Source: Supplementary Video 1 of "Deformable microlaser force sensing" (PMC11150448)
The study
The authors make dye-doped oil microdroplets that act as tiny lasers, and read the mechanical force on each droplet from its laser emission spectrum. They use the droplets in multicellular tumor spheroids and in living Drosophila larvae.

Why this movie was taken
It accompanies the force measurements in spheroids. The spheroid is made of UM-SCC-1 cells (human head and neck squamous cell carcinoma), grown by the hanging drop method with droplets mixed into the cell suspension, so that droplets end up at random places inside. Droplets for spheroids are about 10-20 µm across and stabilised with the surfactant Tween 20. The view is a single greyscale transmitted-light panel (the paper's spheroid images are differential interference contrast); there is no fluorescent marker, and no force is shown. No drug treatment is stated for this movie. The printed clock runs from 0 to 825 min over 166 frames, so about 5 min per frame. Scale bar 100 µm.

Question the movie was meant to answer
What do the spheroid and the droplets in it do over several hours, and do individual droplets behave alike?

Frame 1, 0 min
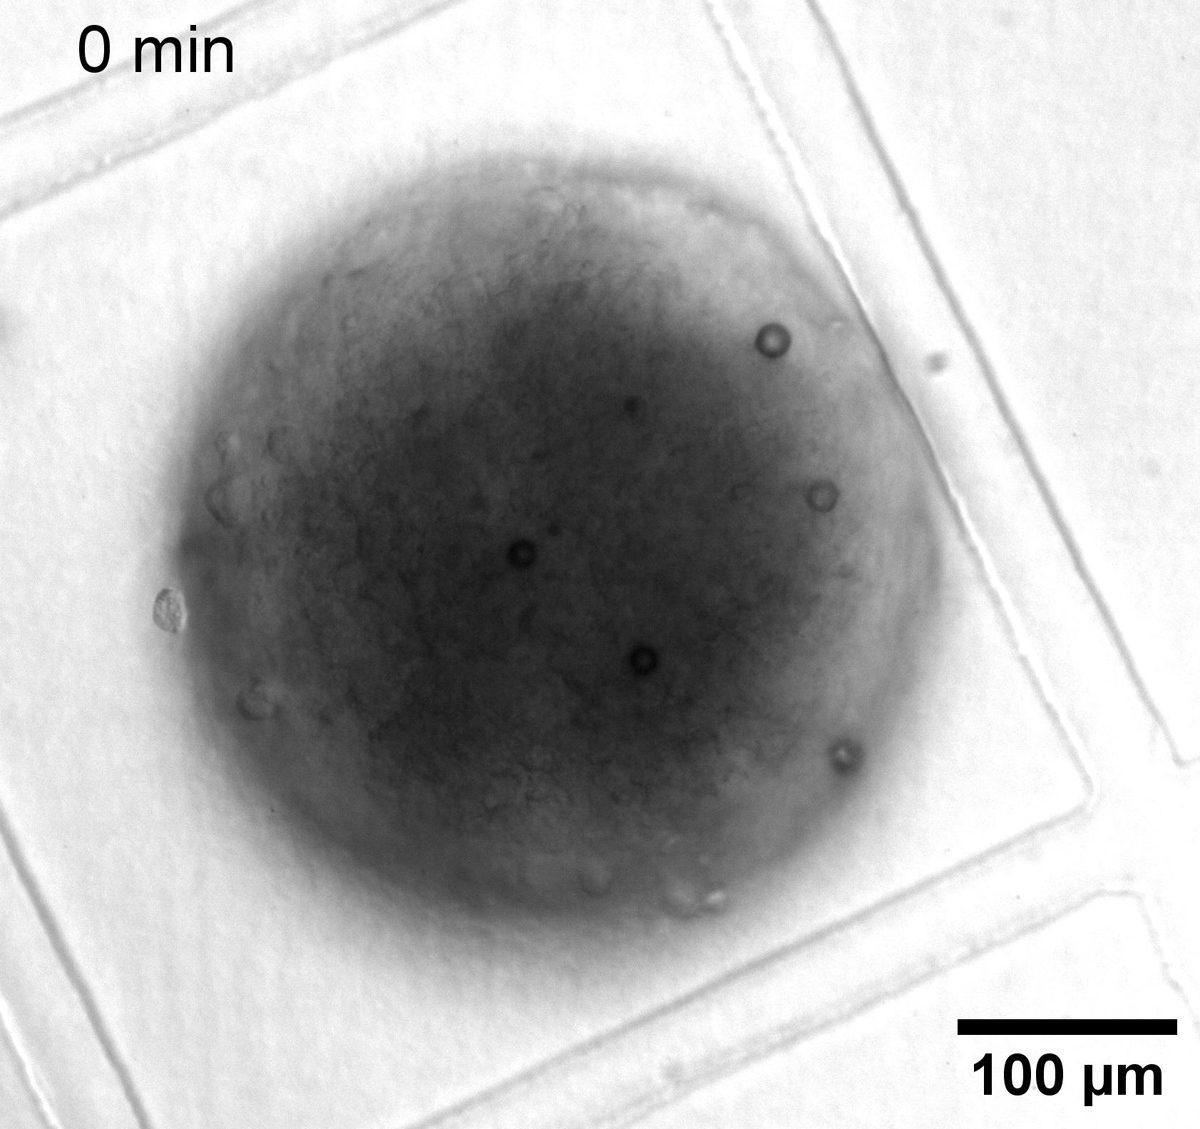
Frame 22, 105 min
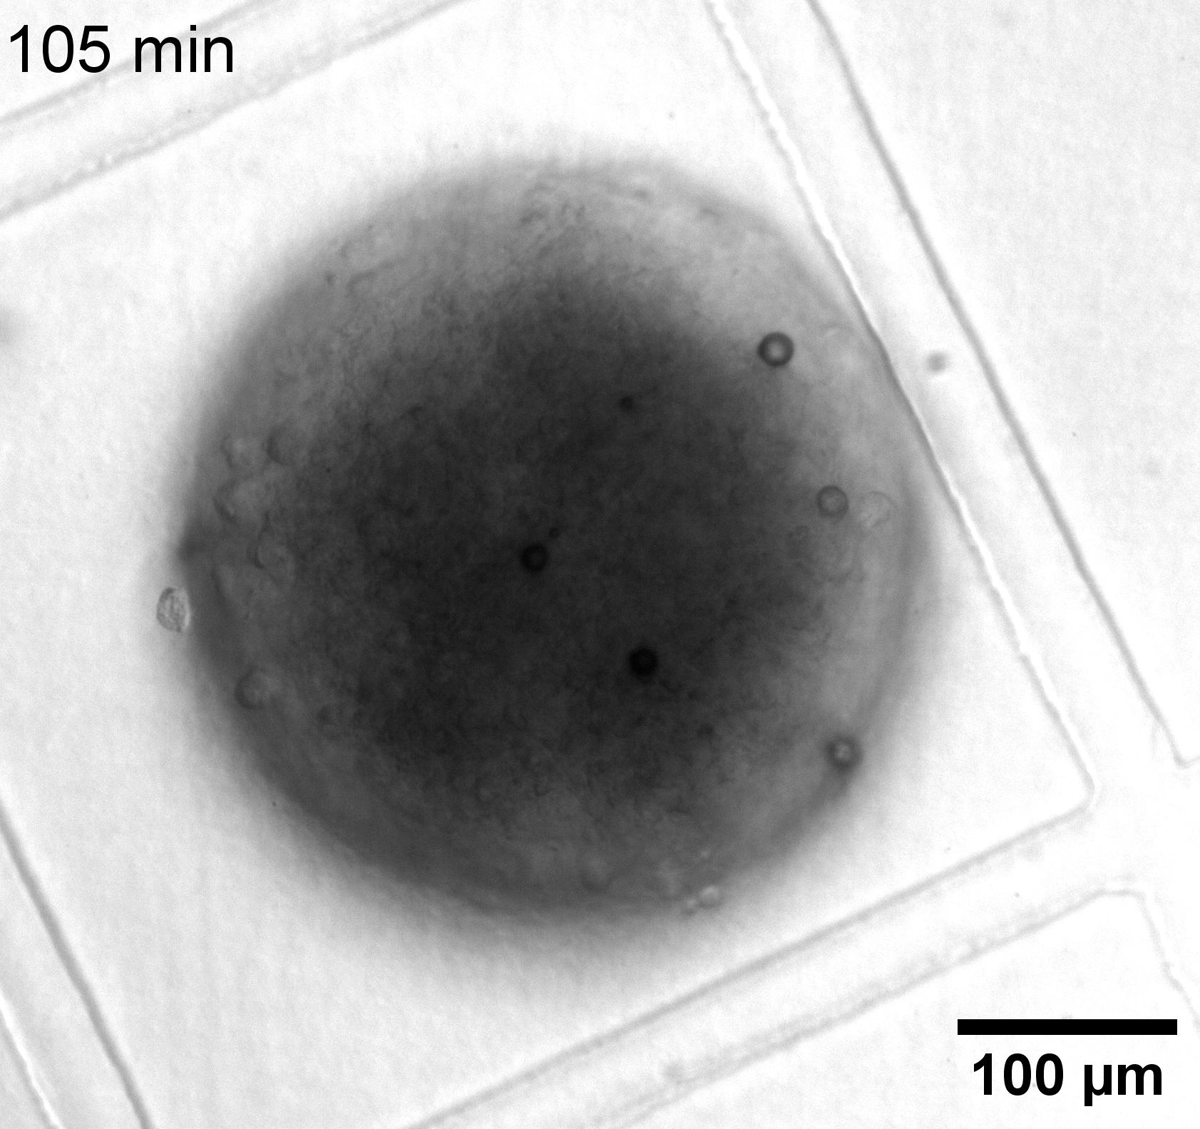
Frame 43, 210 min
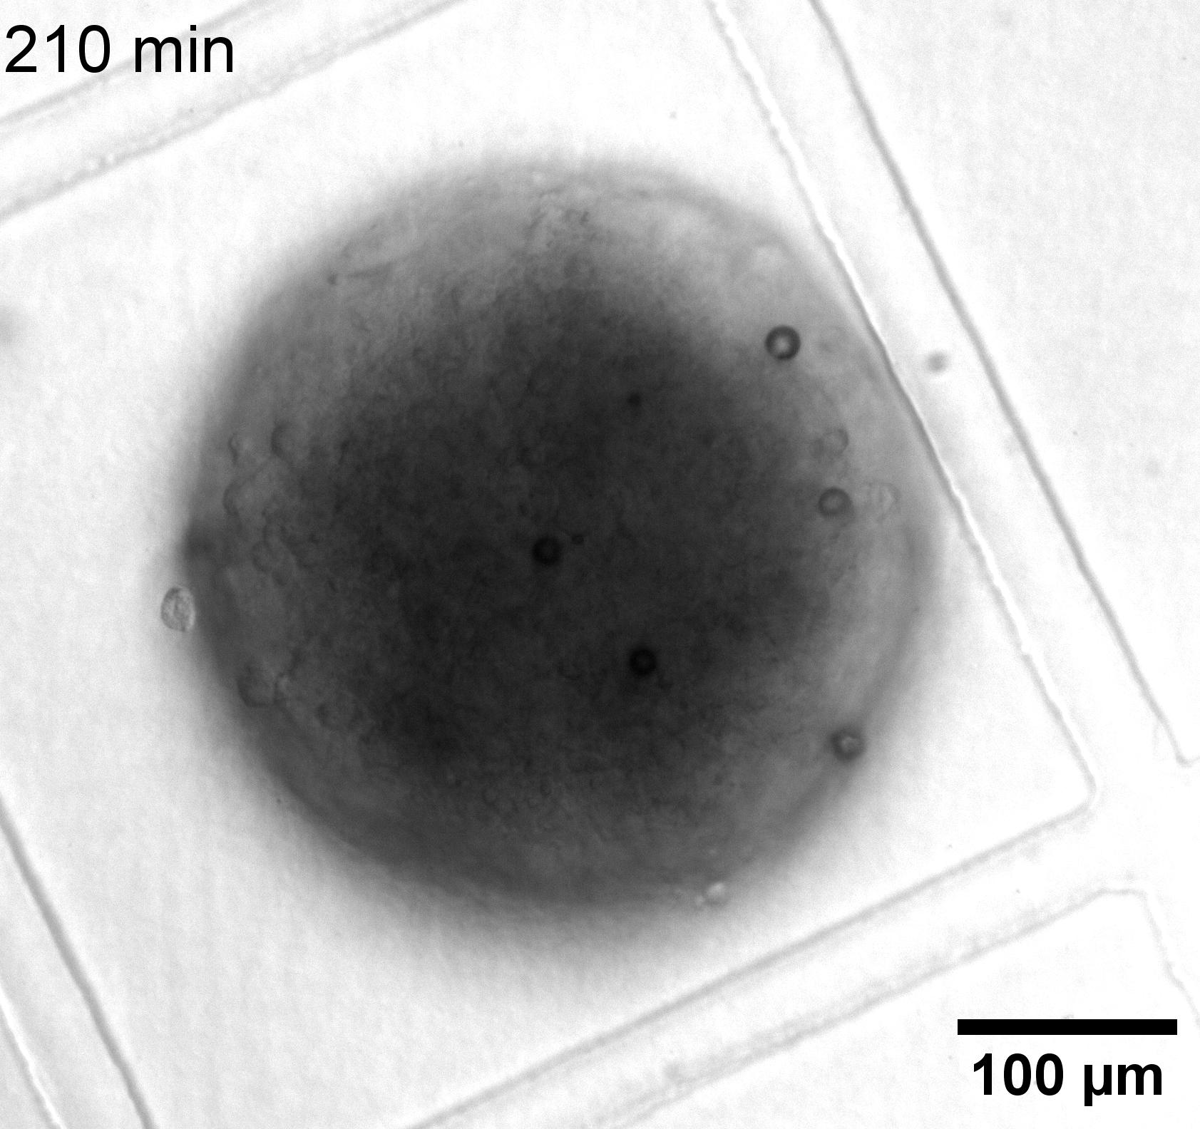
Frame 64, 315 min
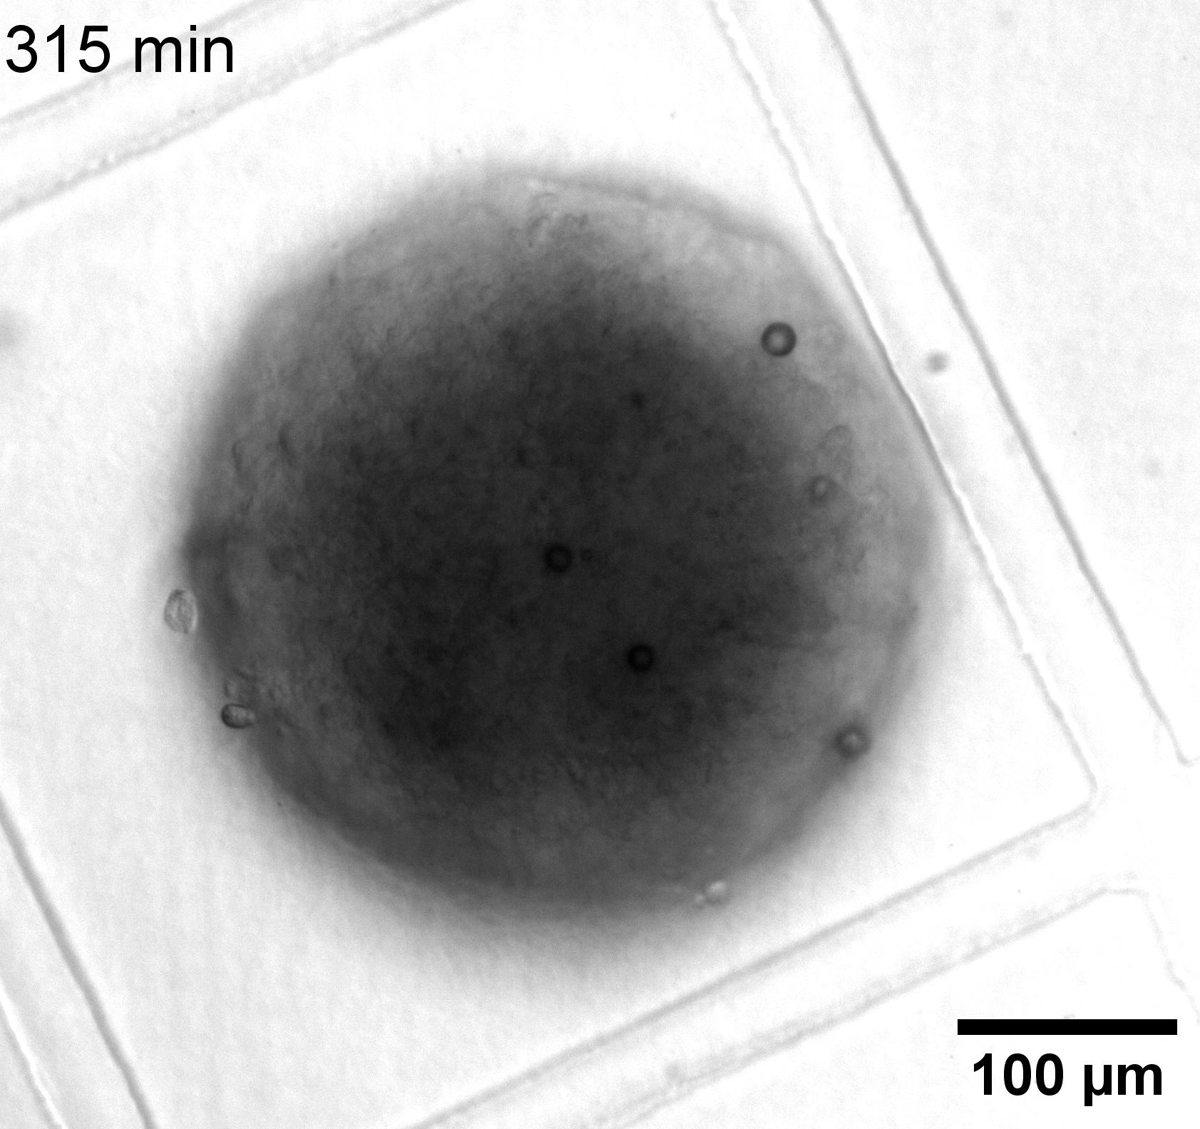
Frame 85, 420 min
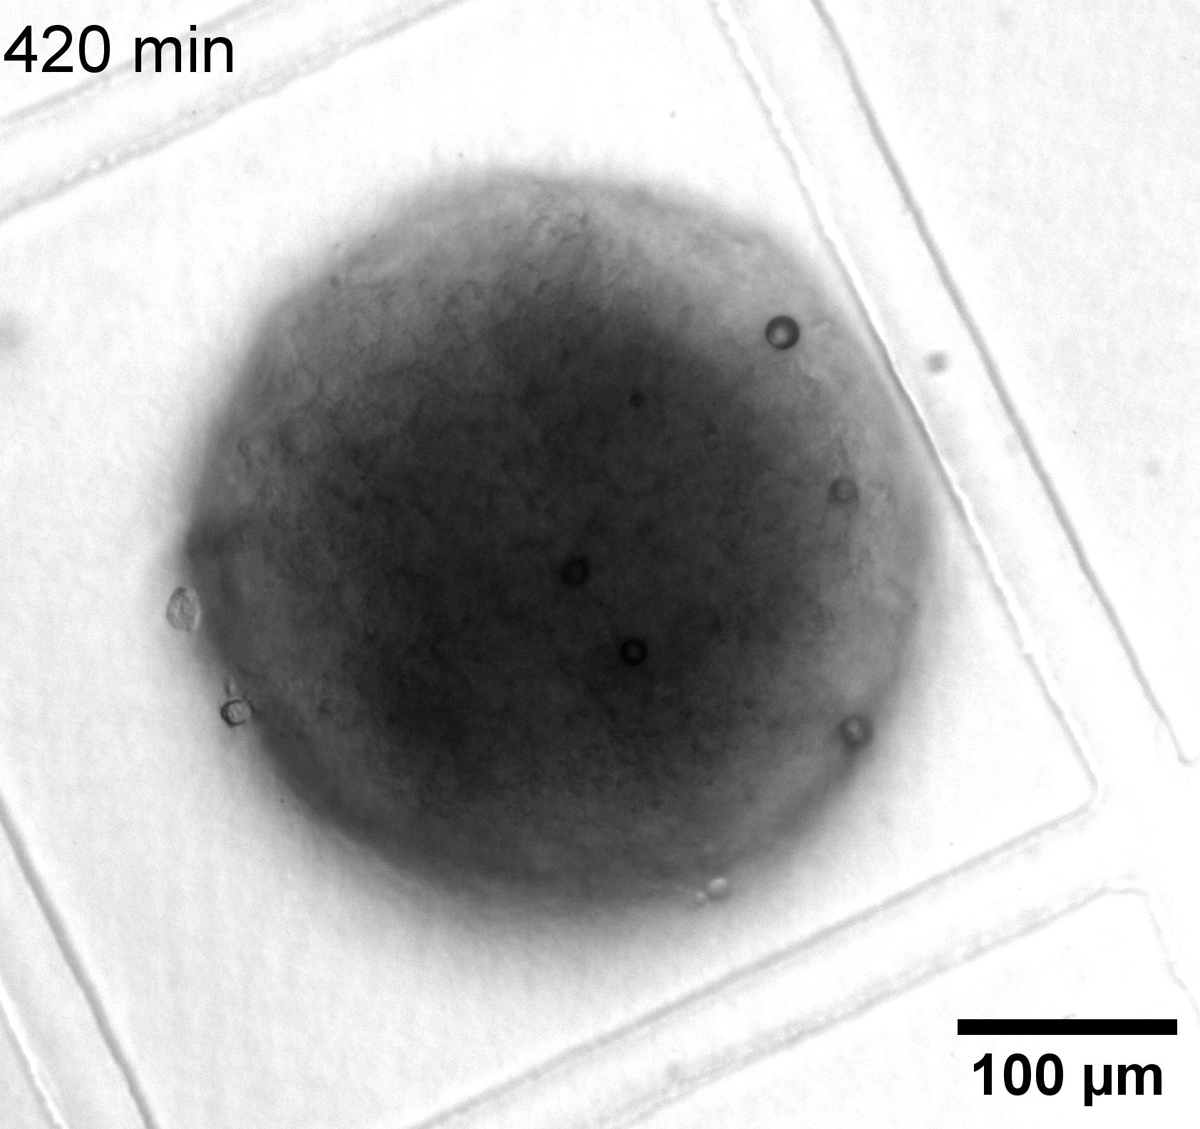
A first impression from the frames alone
The flank shortens along its length about twice as much as the spheroid narrows, and its middle droplet ends further in. Seen: by eye on the contact sheets, the gap between the upper and lower flank droplets falls from about 194 to 172 µm (roughly 11%), while the spheroid narrows by about 5%. The lower droplet creeps toward the others mostly before about 525 min. The upper one slides toward them mostly after about 420 min. The middle droplet, after its in-and-out trips, ends further inside, and rounded or wavy cell outlines collect between it and the margin late on. The notes treat these as unrelated local steps and use the opposed motions only to reject rotation. Inference: together they look like tissue converging along the flank, with the middle droplet squeezed inward and cells piling up outside it. With only three droplets of unknown depth, chance remains possible.

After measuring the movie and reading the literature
Two droplets close in as tumour ball shrinks
In one tumour cell ball, two oil droplets on one side come about 17-20 µm closer over 14 hours; more than half of this fits the shrinkage of the whole ball, and the rest is too small to tell apart from droplets wandering or a slight extra local contraction.

First, what could not be decided. The claim that one flank contracts along its length more than the rest of the spheroid needs depth, repeats and a precise comparison with the opposite flank. There is no z-stack, no other spheroid movie, and no membrane label. The comparison could be run, but a synthetic extra 8% shortening gave a right-left difference of only 1.2-1.8 errors, so a null result there is weak.

What is seen, in one spheroid with six tracked objects: the upper and lower flank droplets approach from 193 to 173 µm over 825 min, or 9% averaged at both ends. The lower droplet moves first, the upper one later. Drift is about 2 µm and common to the field.

The contrast with the spheroid is smaller than stated. Width along the same axis falls 5-6% at most thresholds, so compaction would account for about 11 of the 17 µm. Twelve of 15 object pairs shorten. After removing shrinkage this pair has 6.4 µm left; six of 14 other pairs have as much or more, but without the far-moving central droplet only two of nine do. The closure is also uneven: upper-middle unchanged, all of it between middle and lower.

Tissue texture flow shows vertical shortening on both flanks: right 6-8%, left 7-9%, indistinguishable. Measured along the margin instead, the right is larger (6-7% against 1.5-4%) at all four overlapping radii, within error. That result favours the reader and I report it as such.

The middle droplet ends further inside and more texture shows outside it. But its apparent radius falls from 15 to 11 px, suggesting depth or focus change; outlines were present at frame 46, and contrast also rises at the top. Squeezing is untested.

The source paper's spheroid figure, passages and supplement text plot no size or trajectory. Spheroid compaction by a contractile shell is known in fibroblasts, and inward movement of oil droplets in growing aggregates was measured before. What is new is only this measurement in one UM-SCC-1 spheroid.

Conclusion: gap closure confirmed; special-flank convergence neither shown nor excluded. Compaction plus wandering is the simplest account (about 75%); extra local convergence about 15%. Cause of compaction was not tested.

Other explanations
1. Extra convergence on this flank that pushes the middle droplet inward (about 15%). For: right tangential strain larger at 4 of 4 overlapping radii, steady closure, more texture outside the middle droplet. Against: vertical strain not larger on the right; upper-middle gap unchanged; the middle droplet's size change suggests depth or focus change.
2. Depth change of a flank droplet makes most of the excess (about 10%). For: lower droplet is blurred and near the rim. Against: upper droplet's radius is nearly constant. No z-stack.
3. The whole body shortens more in y than x (may contribute). For: flow -6.3 vs -2.3%; masks 0.55-0.65 fall 4.7-5.9 vs 1.0-2.0%. Against: at 0.7-0.75 the two are similar or reversed, and a grid line crosses the right rim.
4. Stage drift or file artefact (under 2%): common shift does not change distances; no repeated frames.

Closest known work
Nearest: PMC6329783 (passages opened): fibroblast spheroids compact over the first 24 h, driven by a contractile outer shell and reduced by blebbistatin. Same: compaction of a young spheroid. Differs: cell type, hydrogel sensors, no droplet pair or flank tracking.
PMC5607343 (passages opened): oil droplets as tracers moving inward about 1.2 µm/h over 12 h. Differs: aggregates grow, 1 droplet each in 3D, mesenchymal cells; inward flow attributed to surface growth and core death.
PMC13768457 (passages opened): peripheral clusters compact before invasion in 9 of 29 MDA-MB-231 spheroids. Differs: attached loose clusters, matrix invasion, longer movies.
Left as new: only this 2D droplet-pair and flank-strain measurement in one UM-SCC-1 spheroid.

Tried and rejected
My first report said the opposite flank shortens 'just as much'; this was too strong: it left out the tangential result, and the power test shows the comparison could miss an extra 8%. Centroid tracking of the lower droplet was biased by the dark rim and replaced by circle fits. A check ended without output; a check failed on a formatting error and was rerun as a check. Right-rim outline radii are unreliable at the grid line. Grid patches with zero shift probably locked to fixed camera pattern, so that pattern was removed before flow analysis. Residual rms of 11-12 µm is dominated by C1, so pair counts with and without C1 are given instead.

